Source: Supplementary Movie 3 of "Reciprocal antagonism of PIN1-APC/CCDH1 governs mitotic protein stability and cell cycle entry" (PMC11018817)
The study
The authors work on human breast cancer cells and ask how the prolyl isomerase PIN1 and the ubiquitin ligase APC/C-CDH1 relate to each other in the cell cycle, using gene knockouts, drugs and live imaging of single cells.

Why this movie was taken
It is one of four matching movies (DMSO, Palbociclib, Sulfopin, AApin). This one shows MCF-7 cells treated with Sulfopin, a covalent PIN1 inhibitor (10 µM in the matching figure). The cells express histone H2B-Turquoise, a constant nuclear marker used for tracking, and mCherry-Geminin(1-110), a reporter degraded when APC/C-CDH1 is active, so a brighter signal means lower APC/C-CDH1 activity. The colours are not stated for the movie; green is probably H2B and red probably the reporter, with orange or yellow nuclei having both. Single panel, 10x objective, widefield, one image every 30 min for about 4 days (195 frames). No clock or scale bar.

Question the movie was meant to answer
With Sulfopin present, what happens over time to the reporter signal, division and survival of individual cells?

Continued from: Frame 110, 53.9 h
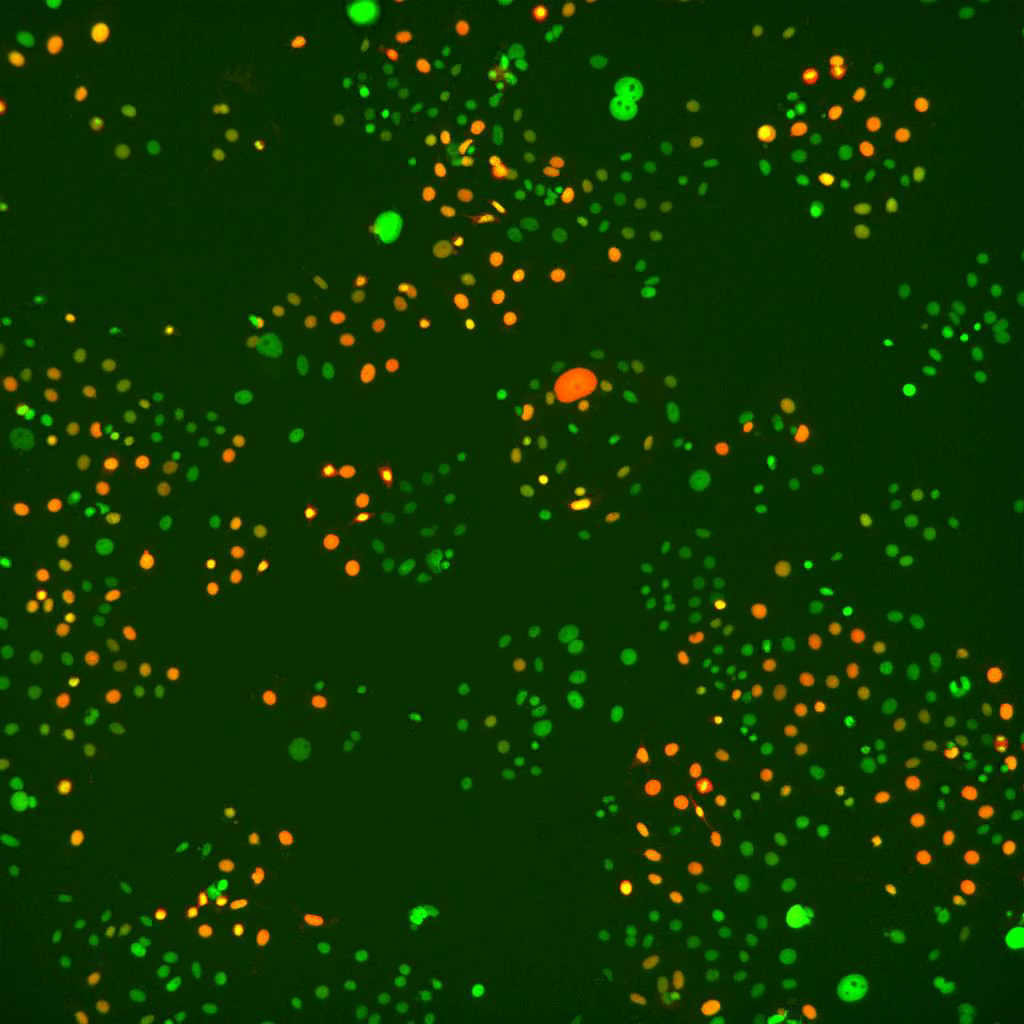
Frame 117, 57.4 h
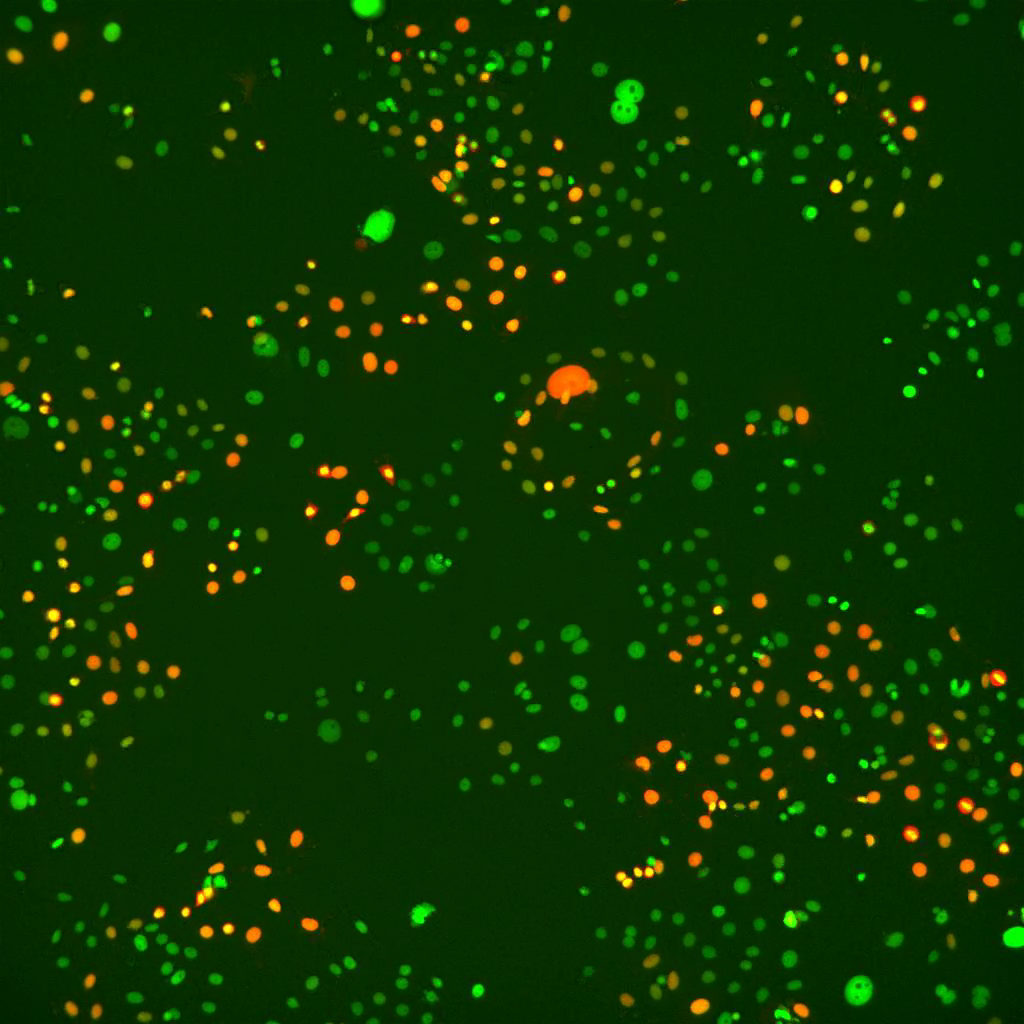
Dividing cells still clear Geminin promptly. The two isolated reporter-positive neighbours at lower left both divide between 55.4 and 56.4 h, leaving small reporter-low daughters. Below the giant nucleus, one cell rounds up by 55.4 h, holds a reporter-filled metaphase at 56.4 h, separates its chromatin by 56.9 h and is reporter-low by 57.4 h. Several metaphases now sit in the lower-right colony.

The compact, reporter-filled state is spreading: nearly thirty cells now show it, against a handful at most in the DMSO movie, so Sulfopin is the likely cause. The spiky cells left of centre hold it for another 3.5 h without dividing or fragmenting. Their soluble reporter has not leaked, so their membranes are probably intact and they are stressed or stalled, not yet dead.

The non-mitotic route continues too. The large nucleus in the upper colony finishes dimming, and another at far upper left loses most of its reporter over about 2–3 h, each staying single. Premature APC/C-CDH1 activation in G2 remains the likeliest explanation; DMSO cells occasionally do the same, so these few do not yet point to the drug. Other daughters keep gaining reporter.

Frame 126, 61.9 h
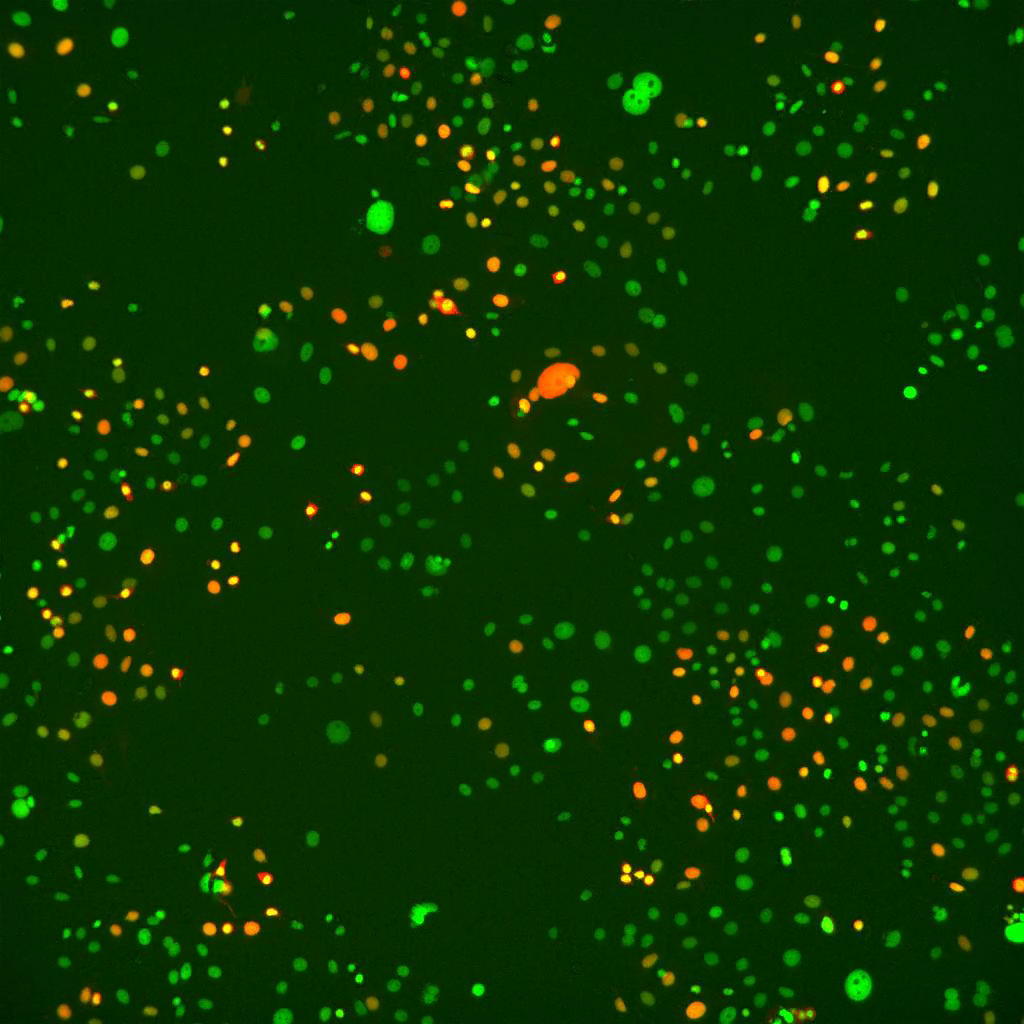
Compact cells are now dying, and the population has stopped growing. In the group left of centre, two spiky cells lose all their reporter within a single frame, at 57.9 and 58.4 h, and a third does so at 59.4 h. Each leaves a small H2B-bright body that fades over the next hour or so. Soluble reporter escaping at once from a shrunken nucleus fits membrane rupture and death, not APC/C activity. A formerly smooth neighbour compacts meanwhile. Above the giant nucleus, a compact reporter-filled cell persists for all 4.5 h, much longer than neighbouring mitoses.

Division has not stopped. In the same group, one smooth-nucleus cell rounds up at 59.9 h and divides by 61.9 h. In the lower-right colony, metaphases and many of their bright neighbours give way to small, reporter-low nuclei, and in the upper colony one cell goes from metaphase at 58.4 h to reporter-low daughters by 59.4 h.

The field nevertheless holds about 700 nuclei, as it did near 53 h, while the DMSO field keeps expanding, so fewer divisions and more deaths now roughly balance. That points to Sulfopin.

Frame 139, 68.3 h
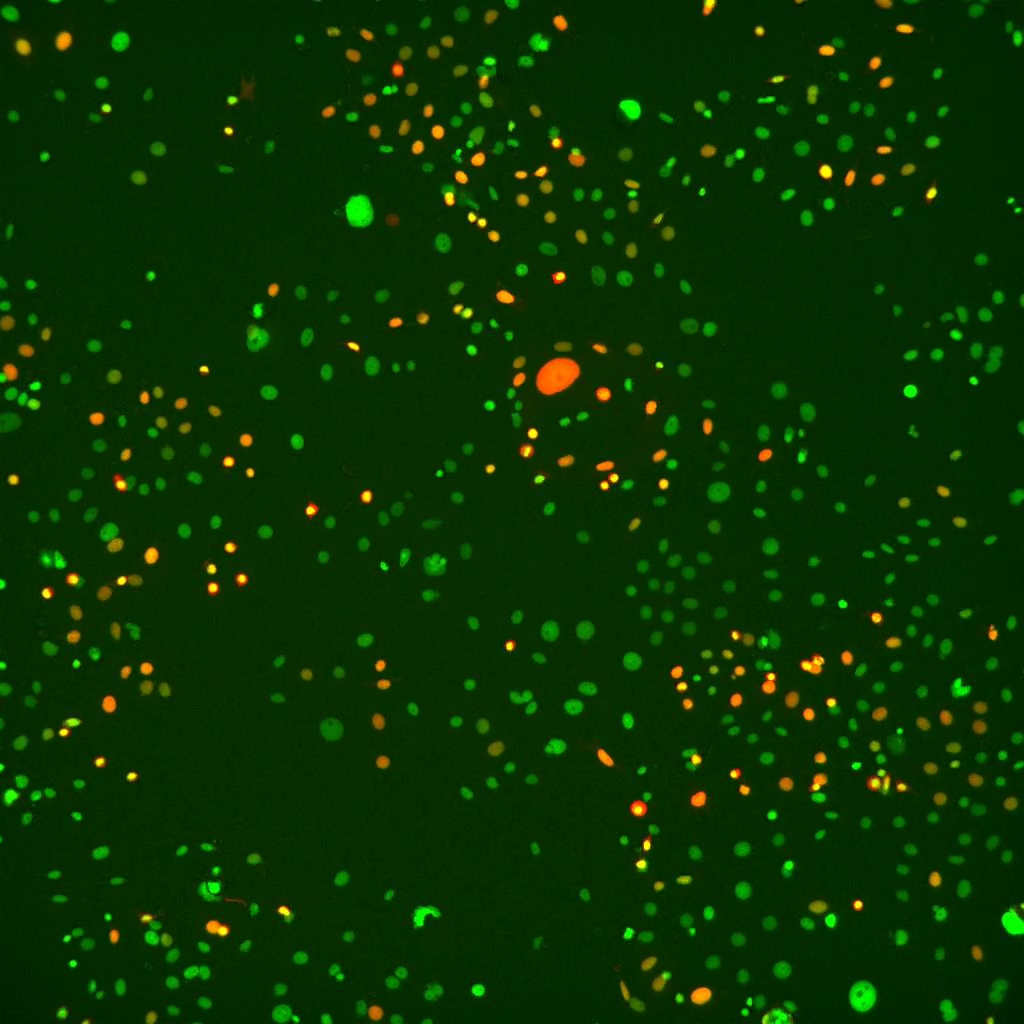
Losing Geminin without dividing is now about as common as recognisable reporter-positive division, whereas in the DMSO movie such divisions still far outnumber gradual losses. This fits a Sulfopin effect on G2 cells. Left of the giant nucleus, a smooth reporter-positive nucleus dims over about 2–3 h and stays single, so premature APC/C-CDH1 activation does not require a giant nucleus. Beside it, one cell rounds up by 62.8 h and is replaced by small, largely reporter-low nuclei by 64.3 h, and another is in reporter-filled mitosis at 67.3 h and leaves a reporter-low pair at 68.3 h.

Compact cells, now a little over thirty, mostly persist. The one above the giant nucleus stays reporter-filled after more than 10 h, and the loose quartet at left is unchanged, favouring a stalled or slowly dying state over mitosis. One spiky cell left of centre loses its reporter at once by 62.8 h, and its H2B-bright remnant fades by 63.8 h, probably death.

Near the top, the long-lived pair of giant reporter-low nuclei collapses within one frame, between 64.8 and 65.3 h, into one compact H2B-bright body, probably the death of a binucleate cell. A sparse group below centre-left gains reporter, probably entering S.

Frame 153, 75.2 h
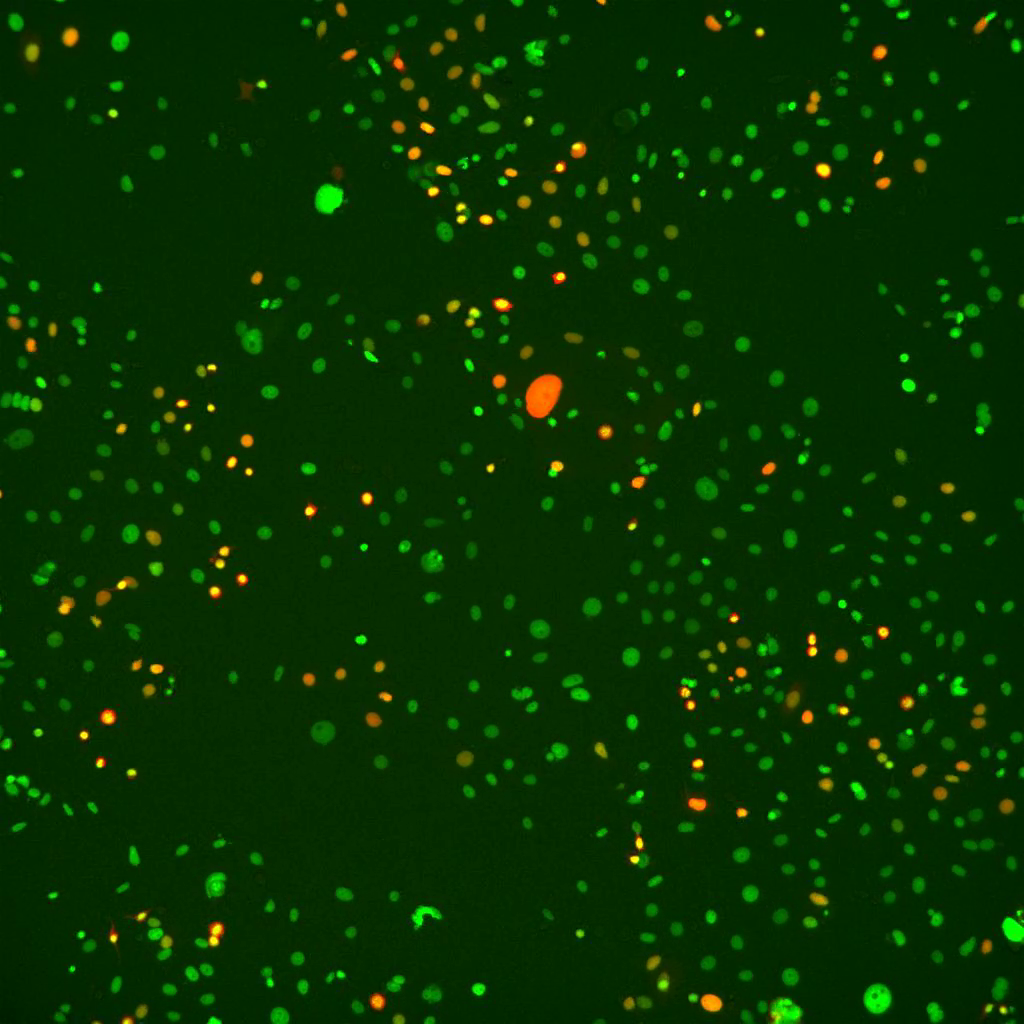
Few cells now enter S, and mitosis itself is often slow or failing. New reporter rises have dropped to a small fraction of the DMSO rate, although two cells in the sparse group below centre still gain it. Just above-left of the giant nucleus, one reporter-positive cell has rounded up by 73.7 h and is still reporter-filled at 75.2 h. Below the giant nucleus, a cell that had entered mitosis near 67.5 h stays rounded and reporter-filled to about 72 h, then loses its reporter without clear daughters, so its checkpoint delay probably ended in failure. Several other neighbours are replaced by small reporter-low nuclei, consistent with continued divisions.

An isolated elongated nucleus below centre dims near the end while staying single. In the sparse group to its left, another fades over about an hour from 73.2 h into one reporter-low nucleus. This again fits early APC/C-CDH1 activation in G2.

The compact cell above the giant nucleus has stayed reporter-filled for nearly 18 h, far beyond ordinary mitosis here. The left quartet also persists, and more of the colony above it turns compact.

The body left by the collapsed pair near the top loses its H2B between 71 and 73 h, leaving a faint ghost, which supports death with nuclear breakdown.

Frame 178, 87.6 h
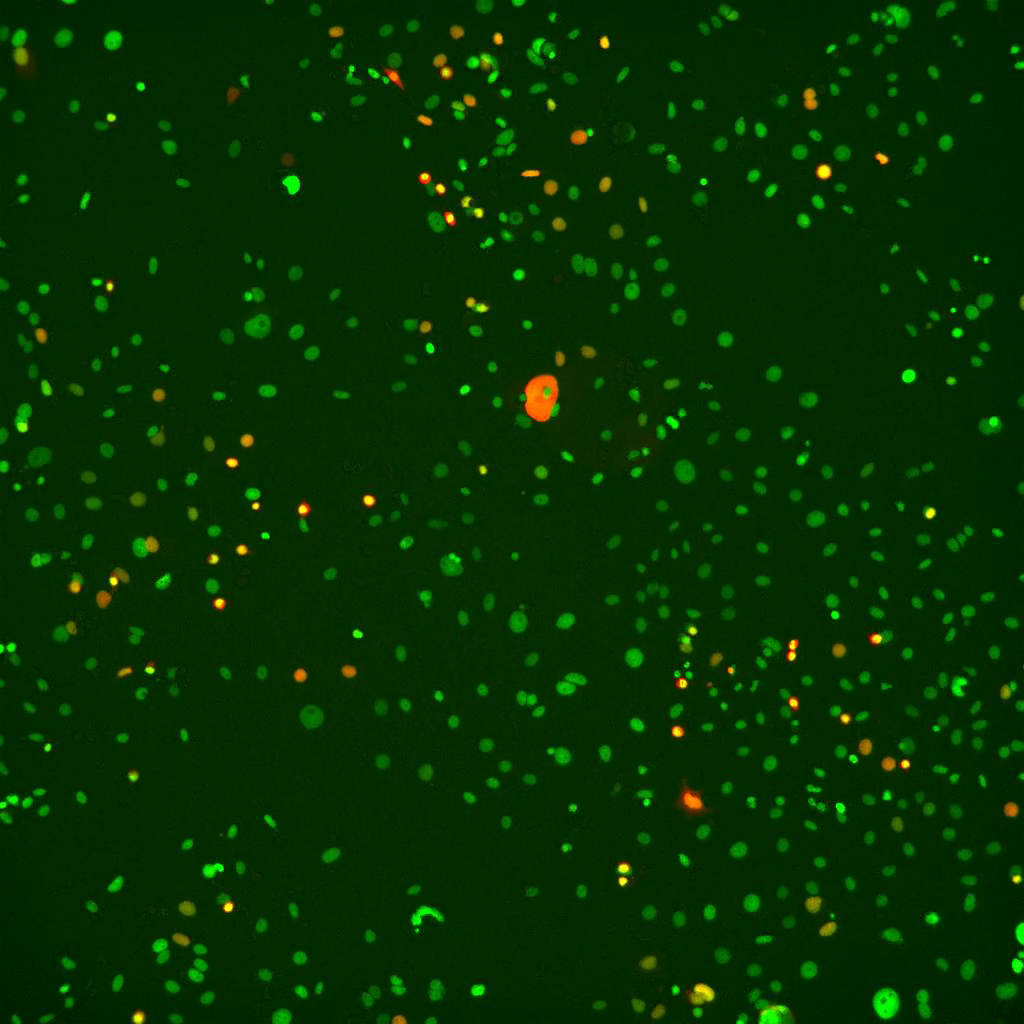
The Sulfopin-treated population has largely stopped starting new cycles. Reporter-positive nuclei fall from about 27% to 16%, new reporter rises are rare, and the field stays near 640 nuclei. In the DMSO movie, far more crowded by now, about a third of nuclei remain positive and numbers keep climbing, so crowding or medium age alone does not explain this. Most reporter-low cells are probably in long G1, quiescence or G2 exit, though some never express the reporter.

Division still works, slowly at times: right of the giant nucleus, a cell reporter-filled and rounded since 74.2 h separates into a reporter-low pair by 77.2 h. Just below it, a smooth nucleus dims gradually from about 79 to 86 h and stays single, again fitting APC/C-CDH1 activation without mitosis.

Several long-lived compact cells die. The one above the giant nucleus loses its reporter at once at 77.2 h, leaving a small H2B-bright body that fades by 78.7 h. The rounded cell nearby never divides; its reporter disappears at 80.7 h, followed by its H2B. Two isolated compact cells and most of the left quartet persist. The large H2B-bright body at upper left shrinks sharply between 83.1 and 84.1 h, probably dying. A small reporter-low nucleus now sits in a notch of the giant nucleus.

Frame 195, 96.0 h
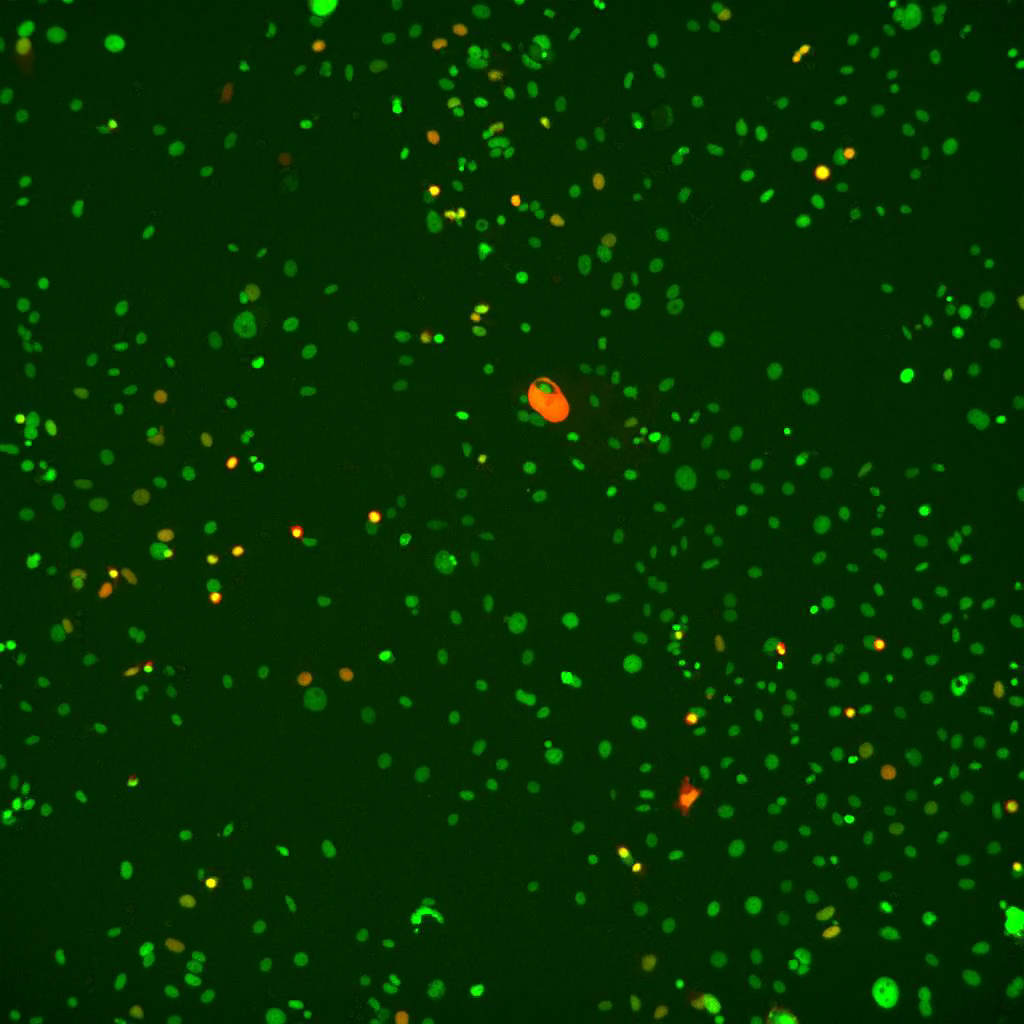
By the end only about 12% of Sulfopin-treated nuclei carry reporter, few are newly rising, and the field holds about 640 nuclei, fewer than at 60 h. The DMSO field has by now passed 1,400 nuclei with a third still reporter-positive. Sulfopin has therefore probably stopped population growth, with active APC/C-CDH1 in most cells that express the reporter. Longer G1, quiescence or exit from G2 could each give this state. The right-edge colony cannot decide between them, since it was dark even while dividing.

Mitosis is still possible. Just above the giant nucleus, one reporter-positive neighbour is replaced by a small reporter-low pair by 89.1 h. The other enters mitosis by 92.5 h and leaves reporter-low daughters at 93.5 h.

Death continues locally. The bright H2B body at upper left holds until 93.0 h, then fades to a ghost by 94.5 h, consistent with nuclear breakdown. The two isolated compact cells and most of the left quartet remain stalled, reporter-filled.

The giant nucleus still curves around a gap holding a small reporter-low nucleus, which has stayed there all interval. Engulfment is possible, a crescent host nucleus being typical of entosis (PMC10907354), but MCF-7 entosis is known mainly in detached cells (PMC12524069), so an overlying neighbour is as likely.

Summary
MCF-7 cells accumulate Geminin reporter when APC/C-CDH1 shuts off near S-phase entry, then destroy it through APC/C, normally at mitotic exit. A step at 24.7 h, shared by all four movies, was probably drug addition: before it even the Palbociclib cells cycled freely. The first day is therefore probably untreated growth, from about 220 to 390 nuclei. For about a further day cells kept cycling in step with their relatives; one upper-right family divided near 2.5 h, at 21–24 h and again around 48 h. Mitotic cells stayed reporter-filled through metaphase and usually became reporter-low daughters within a frame or two.

From about 50 h, some 26 h after probable addition, three outcomes coexisted: division, gradual reporter loss from a nucleus that stayed single, and compaction into long-lived reporter-filled cells, many of which later died. Nuclei levelled off near 700 at 53–60 h and fell to about 640. Reporter-positive nuclei fell from about 44% at 42–48 h to 12% at 96 h, although occasional divisions continued.

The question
The movie, read against its DMSO match, answers this largely. Sulfopin does not block division at once: cells gain and lose reporter for about a day after probable addition (24.7–50 h). Then S-phase entry fades, from roughly the DMSO rate before 41 h to almost none after 73 h, and population growth stops. The DMSO field kept growing to more than 1,400 nuclei with about a third reporter-positive, so crowding, reporter fading or culture age alone do not explain the shift. Palbociclib acts faster and more completely, leaving almost no reporter by about 47 h; AApin resembles Sulfopin. Sulfopin therefore probably leaves most cells with active APC/C-CDH1, with local, gradual death on top. Two cautions apply: each movie is one field, and some cells, including the whole right-edge colony, divide without showing reporter, so a dark nucleus is not always an arrested one.

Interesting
Some reporter-positive nuclei dim over about 2–4 h, occasionally longer, without visible division, commonest around 60–70 h, when they are about as frequent as recognisable reporter-positive divisions; in DMSO they are rare. This could be CDH1 activation in G2, known elsewhere after DNA damage through p21 and EMI1 loss (PMC5007458). I am fairly sure of the loss, less of the cause. Tracking with a CDK2 or PCNA reporter, DNA content and CDH1 knockout would test it.

Compact, reporter-filled cells appear from about 51 h, reach a little over thirty and are nearly absent from DMSO. Some last to 96 h; others lose all reporter within one frame and leave a fading H2B-bright body, which fits membrane rupture. Their death is fairly clear, the state before it uncertain. Phospho-histone H3, a nuclear-envelope marker, cleaved caspase-3 and a membrane-permeability dye would separate stalled G2, failed mitosis and slow dying.

The giant nucleus stays reporter-high without visible division throughout, and from about 77 h curves around a small reporter-low nucleus. Its APC/C-CDH1 may be durably off, perhaps with endoreplication or re-replication, and it may have engulfed a neighbour. Sustained reporter is fairly certain; engulfment is a guess. Confocal imaging with membrane and lysosome markers, plus EdU, would test both.

